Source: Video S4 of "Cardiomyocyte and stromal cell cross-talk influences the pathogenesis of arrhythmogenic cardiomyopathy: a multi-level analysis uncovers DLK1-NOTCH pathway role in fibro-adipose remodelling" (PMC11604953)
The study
The authors combine human iPSC-derived cardiomyocytes (CM, 85%) with primary human cardiac mesenchymal stromal cells (cMSC, 15%). Each cell type is either healthy control (HC) or carries a PKP2 mutation causing arrhythmogenic cardiomyopathy (ACM), giving four co-cultures. They ask how each cell type affects the other.

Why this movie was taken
It is one of four movies (S1-S4) accompanying the contractility analysis of day-10 monolayers. The file carries no label; which of the four co-cultures it shows, and the pacing rate (spontaneous, 0.5, 1 or 2 Hz), are not stated. It is a single greyscale view, apparently transmitted light, with no fluorescent marker; movement is the readout, extracted with MUSCLEMOTION software. Methods: 40X air objective, about 37 °C, field electrodes near the monolayer, 100 frames per second, 20 s recorded after 20 s of pacing. Whether the file plays in real time is not stated; many frames are duplicates. No scale bar or clock.

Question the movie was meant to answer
How does this co-cultured monolayer move over time, and how regular is its movement?

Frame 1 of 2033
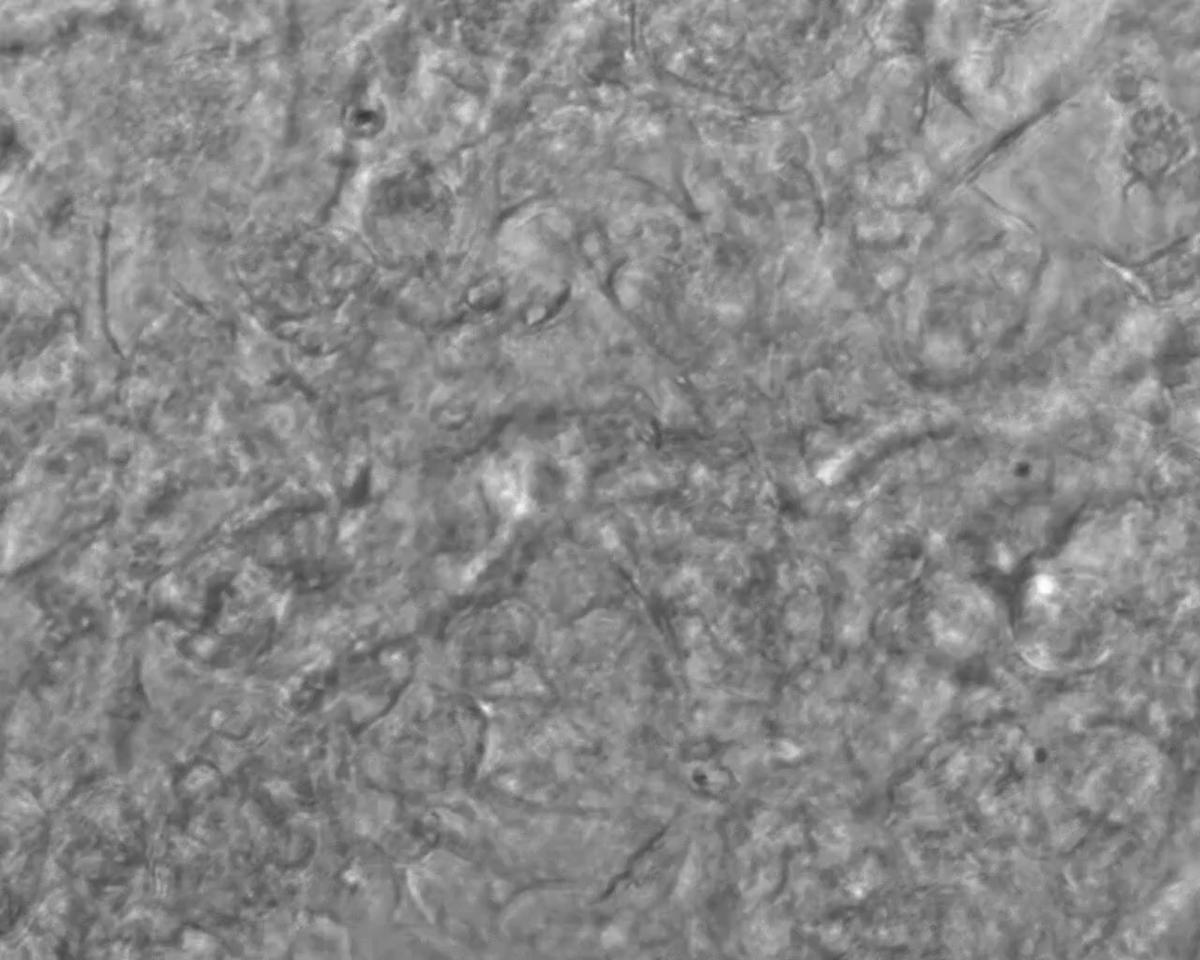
This monolayer is a small model of heart muscle: human iPSC-derived cardiomyocytes supply the force, and about one cell in seven is a cardiac mesenchymal stromal cell that makes matrix and signals to the muscle cells. In such cultures a spontaneous or electrode-evoked action potential opens L-type calcium channels, the sarcoplasmic reticulum releases more calcium, and sarcomeres shorten until SERCA and the sodium-calcium exchanger clear it. Gap junctions pass excitation between cells, while desmosomes, which need plakophilin-2 (PKP2), carry the pull. Loss of PKP2 function is known to weaken adhesion and also to disturb coupling and calcium handling, so either partner's genotype could alter the beat's strength, timing or regularity. Which pairing and pacing rate this is remains unknown.

Here the cells form a nearly continuous, crowded sheet, with granular, probably cardiomyocyte-rich areas crossed by thin borders and elongated processes. A smoother, thinly spread area near one corner could be a stromal cell, but shape alone cannot identify it without a marker. A few rounded bodies, probably loosely attached or dying cells, sit on the sheet. A single frame cannot show whether the muscle is relaxed or contracting, so this is only a positional reference: coordinated displacement and recoil of these borders will reveal each beat.

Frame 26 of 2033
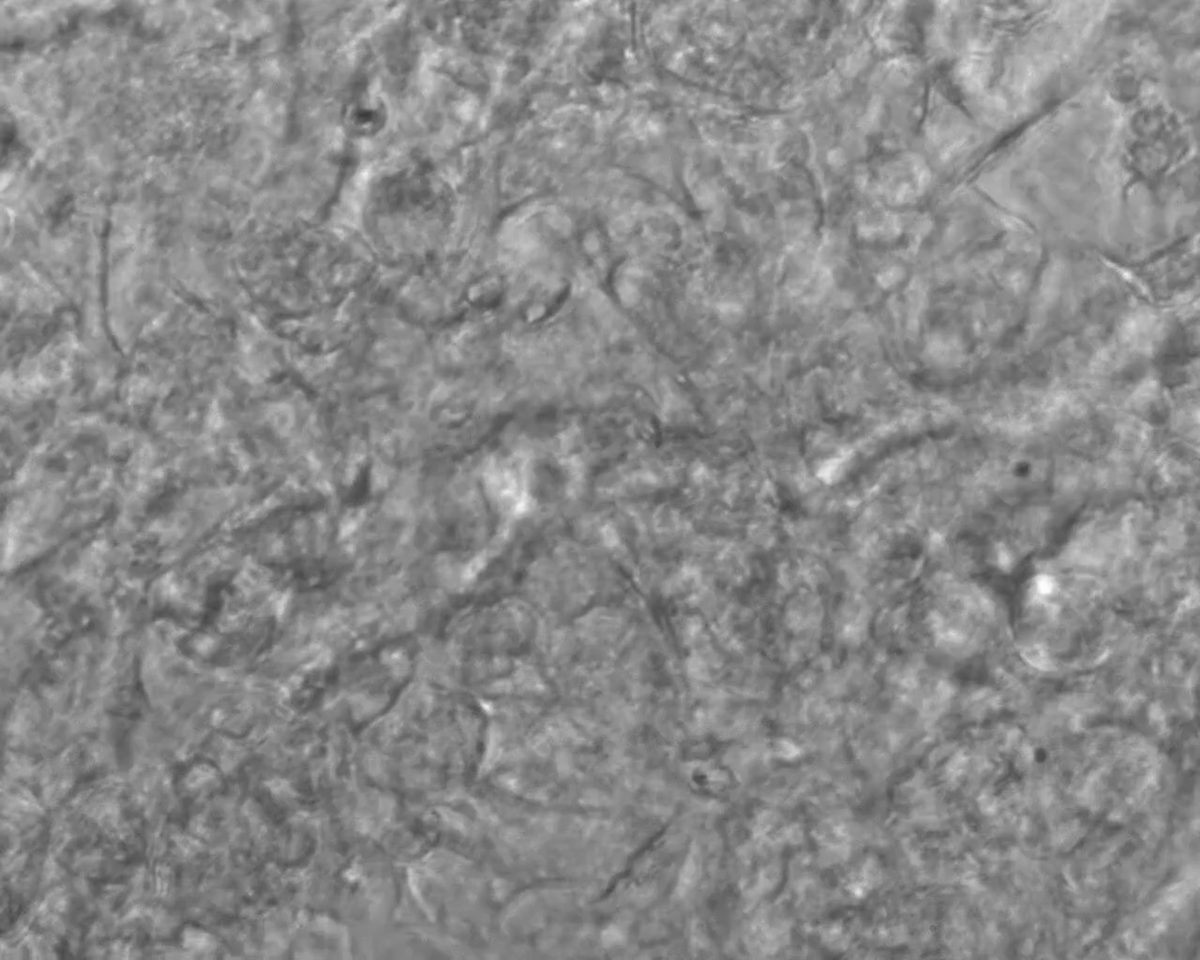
The monolayer rests for about the first 20 frames, then its first contraction is just beginning as this interval ends. Up to frame 21 the cell borders, elongated processes and rounded bodies hold their positions. By frame 25 the cells across the left and middle of the sheet have all moved the same way by a very small amount, about a tenth of the movement of a full beat, while the right side has not moved. Such a small step is hard to see by eye, but its shared direction marks it as a pull, not noise.

The still stretch is probably diastole, with cytosolic calcium held low by SERCA and the sodium-calcium exchanger so that few myosin cross-bridges form. The stir at its end is probably the first rise in cross-bridge number after excitation, although neither voltage nor calcium is recorded.

If the file plays at the recording rate, the rest lasted at least 0.2 s, short enough to fit between beats at several of the possible rates. It says nothing yet about rhythm or about either partner's genotype. The frames up to 21, not the last ones, give the resting position for judging later movement.

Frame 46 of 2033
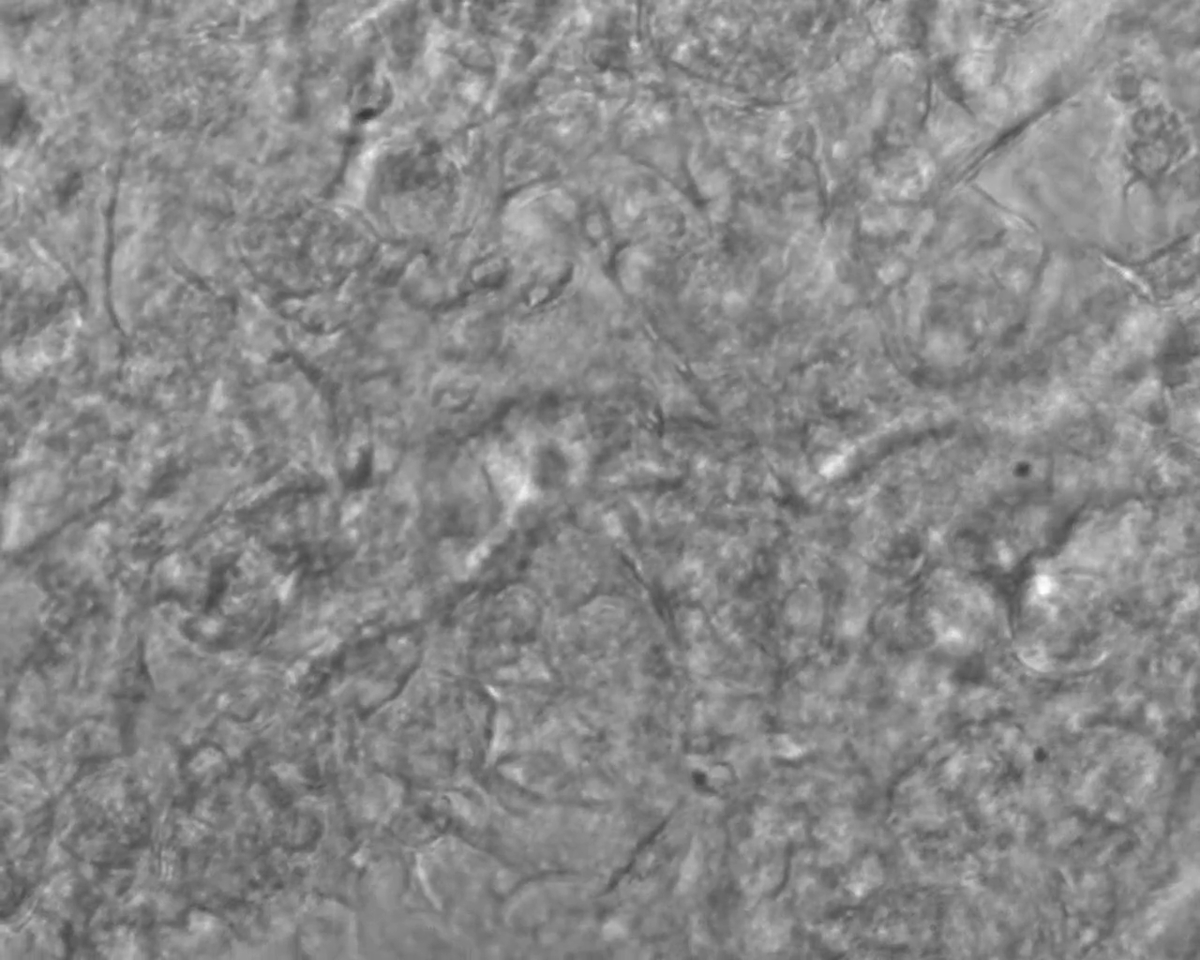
Most of the monolayer now contracts, its first full pull of the movie. The long border on the left slides mainly along its own length, toward the upper edge of the view, with a smaller sideways shift toward the middle of the sheet. Some processes bend and darken, probably because shortening cells thicken and change focal plane. Movement rises steeply from about frame 25, peaks near frame 41 and has eased by about a tenth by frame 45, so relaxation is just starting. A peak within about 16 frames fits rapid calcium-activated cross-bridge formation, though calcium is not recorded.

The pull is uneven. The upper left travels farthest, a little over 2% of the field's width, and movement fades steadily across the sheet until the smooth, spread area barely moves; cells at the lower right shift slightly the opposite way, toward the middle. Along the direction of travel much of the left side is stretched by about 1%, not shortened, so it is probably carried partly by stronger muscle beyond the view. The quiet side may hold stromal cells, firmly anchored or weakly active cardiomyocytes, or balanced opposing forces; movement alone cannot reveal a conduction block or a PKP2 effect.

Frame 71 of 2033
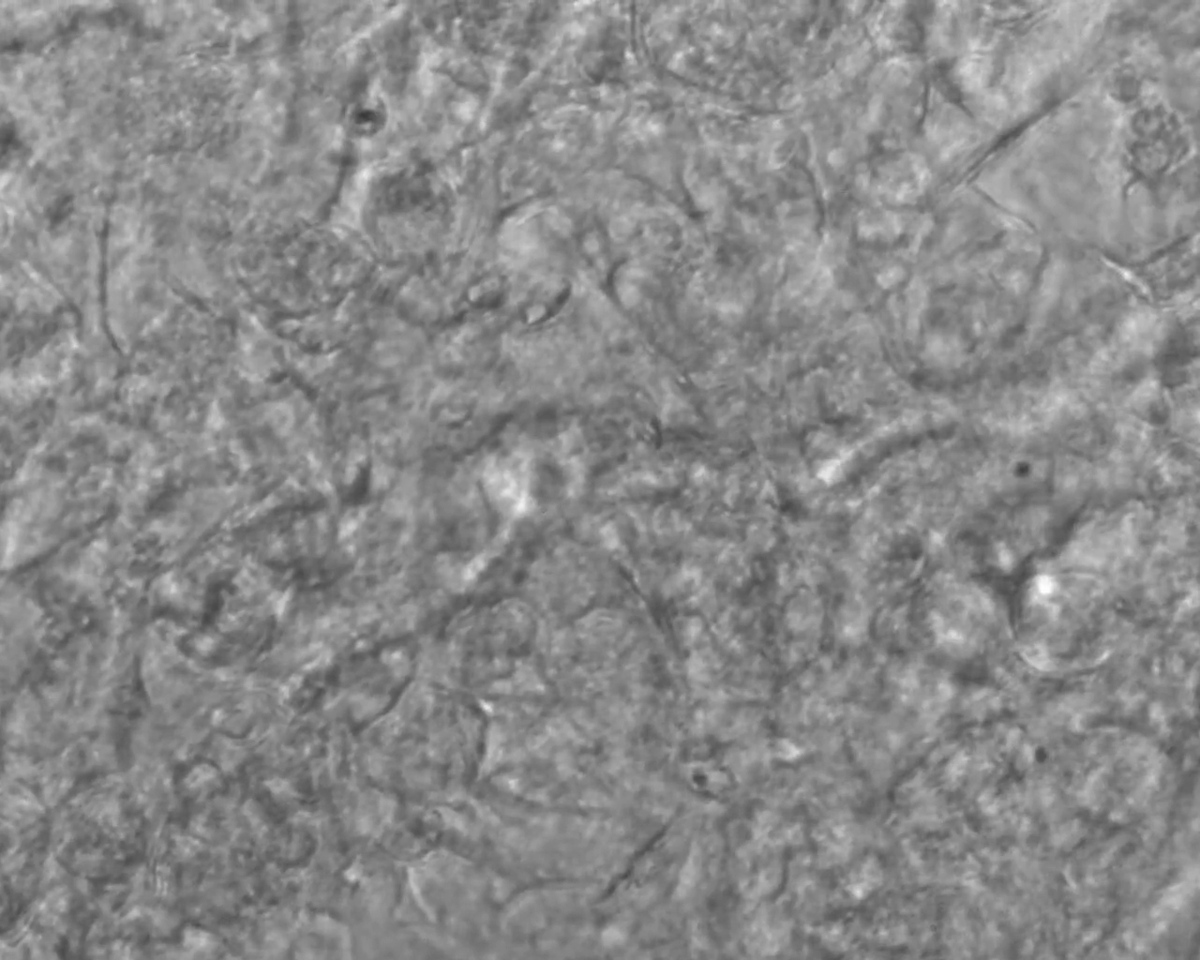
The contracted cardiomyocytes now relax, nearly completing the first full beat in the movie. The long left border and the cell edges near the lower centre slide back along the path they were pulled, which supports the early quiet frames as the resting state.

About two thirds of the recoil is over by frame 59 and about four fifths by 63; the rest fades slowly, with roughly an eighth of the displacement left at 71. A return that slows as it nears rest fits falling calcium and detaching cross-bridges, with the stretched matrix, titin and cell contacts probably pulling the sheet back; calcium and force are not measured. If the file plays at the recording rate, the main fall takes about 0.2 s after the peak and the slow tail lasts beyond 0.3 s.

The smooth, spread area and rounded bodies on the right again barely move, and the few cells there that had shifted toward the middle also return, so the uneven motion holds through both phases of this beat. One beat cannot show regularity; the wait before the next will.

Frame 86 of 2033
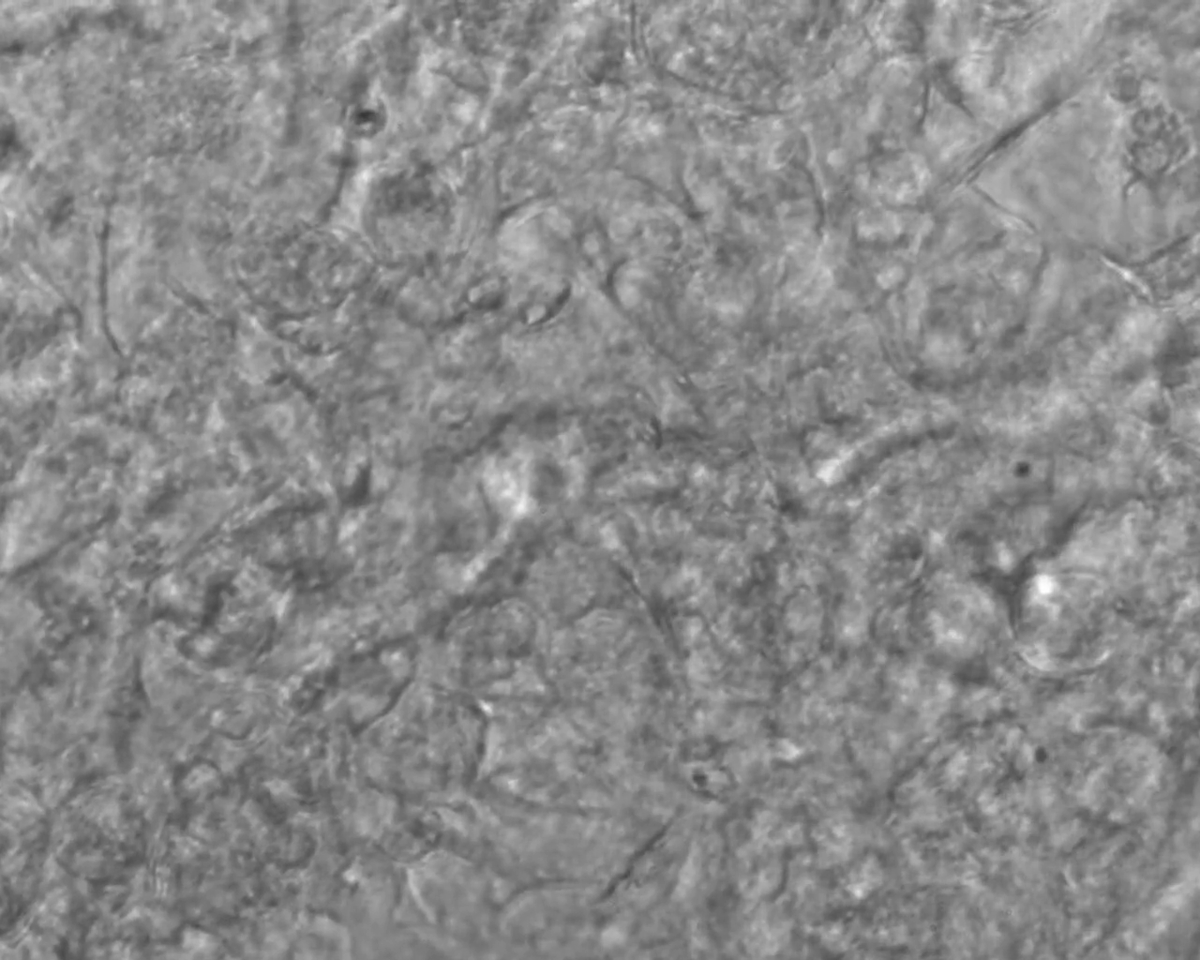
The monolayer is almost fully at rest again, with no second beat by frame 86. The last few per cent of the first pull drain away over this interval, and the long left border, the nearby processes and the dense, granular cells beside them settle at their starting positions. The cardiomyocytes are therefore probably in diastole, with calcium low and few cross-bridges attached. Their return to a stable position also argues against the first contraction having been drift or lasting deformation.

The wait now begins to limit the rhythm. The first pull started just before frame 26, so about 60 frames have passed without another. If each frame represents 10 ms, that is about 0.6 s, which makes regular one-to-one beating at 2 Hz less likely; slower pacing, spontaneous beating or a missed response all still fit. Duplicated frames and uncertain playback speed keep this tentative. One beat still reveals nothing about regularity or either partner's genotype.

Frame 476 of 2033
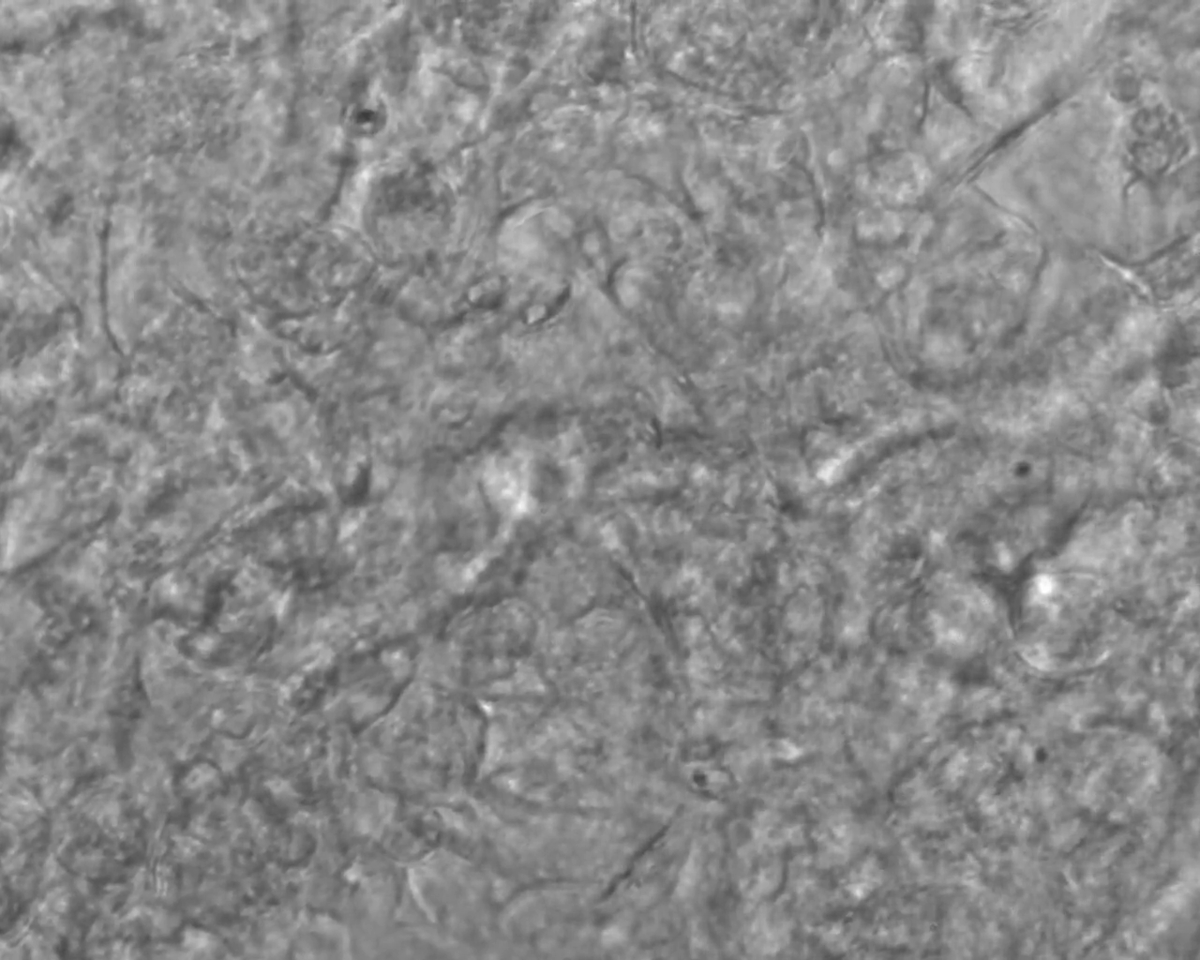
The monolayer first repeats single beats and then pulls twice in one cycle, the first break in its rhythm. After the opening beat, three single contractions begin near frames 122, 219 and 316, each as strong as the first and each followed by full relaxation. A fifth begins near 408. Its recoil has gone only about 40% of the way by 433 when the same tissue pulls again, reaching about four fifths of the first peak near 441. This second pull moves the same cells in the same direction, so most of the moving sheet takes part or is carried.

A pull during relaxation could be an aftercontraction, from early spontaneous calcium release or an early afterdepolarisation, or a second excitation arriving early. PKP2-deficient mouse cardiomyocytes can show calcium after-transients of this kind (PMC5524637), but healthy iPSC-cardiomyocytes may also be unstable, and genotype here is unknown.

By 476 the sheet is within about a tenth of its resting position, with no visible tearing or lasting strain; microscopic damage at PKP2-containing junctions would be missed. The five main onsets are 92 to 97 frames apart, near 1 Hz at 100 frames per second, so the main beat is fairly steady so far.

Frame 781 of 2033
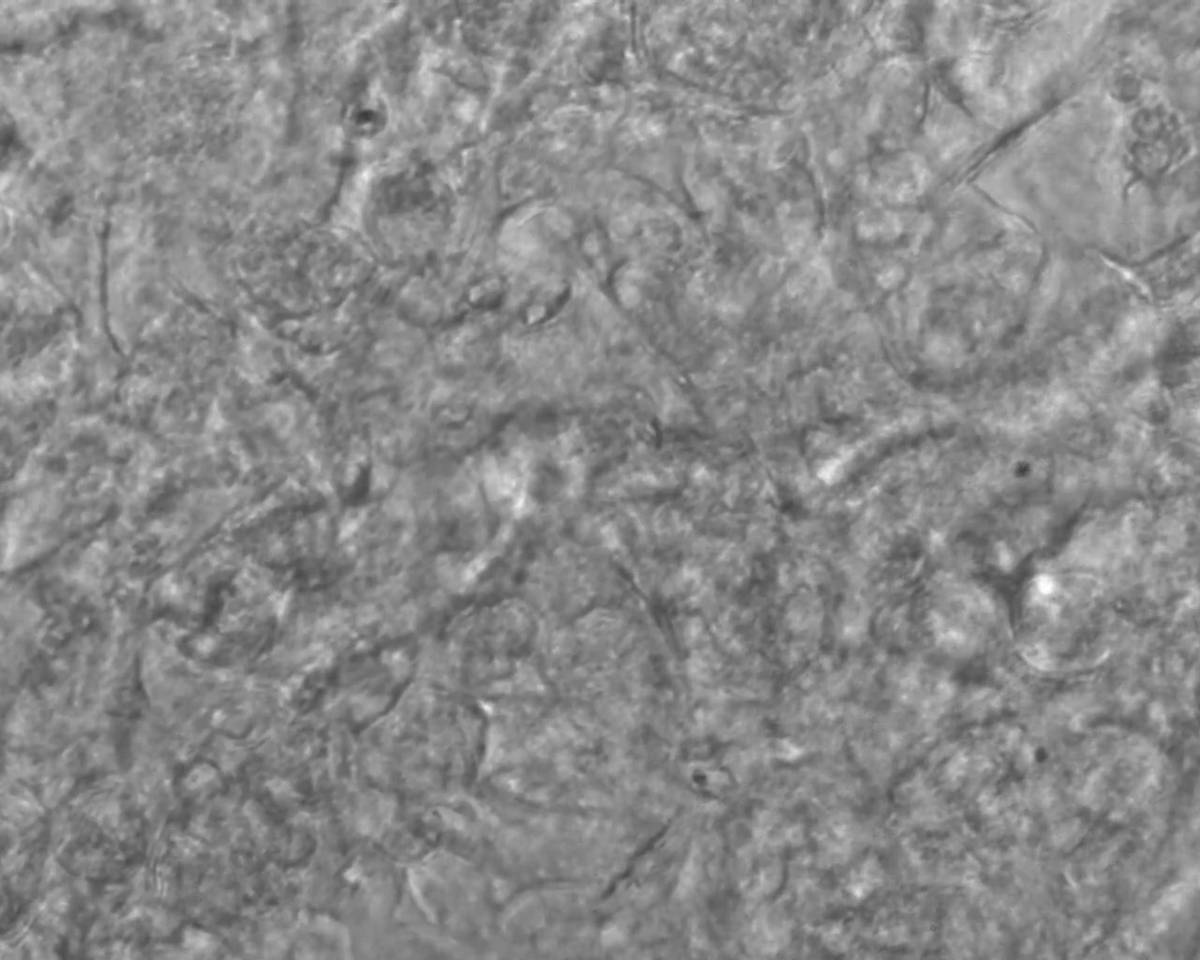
The monolayer pauses, recovers its single beat and then pulls twice again, and this time two spots in the sheet do not return to their former shape. The next main beat starts near frame 523, a long 115 frames after the last main onset but only 87 after the second pull. That near-normal wait suggests the extra pull reset an intrinsic pacemaker, as fixed-rate pacing in control of the sheet would not be. Single beats follow near 523 and 615. The beat near 707 peaks at 717, relaxes about a third of the way by 729 and is pulled in again to a second peak at 741, then drains to near rest by 781.

During this doublet two roughly cell-sized patches, one around the bright rounded cell near the centre and one in the upper middle, change their internal pattern and keep the new one, while nearby tissue returns. Before this they had recovered after every beat. Probably a cell in each place has rounded, shifted or partly lost its hold; hypercontraction or cell death would also fit, and nothing here reports which. The rest of the sheet shows no tearing.

Main intervals now range from 91 to 115 frames, so the rhythm is no longer strictly regular.

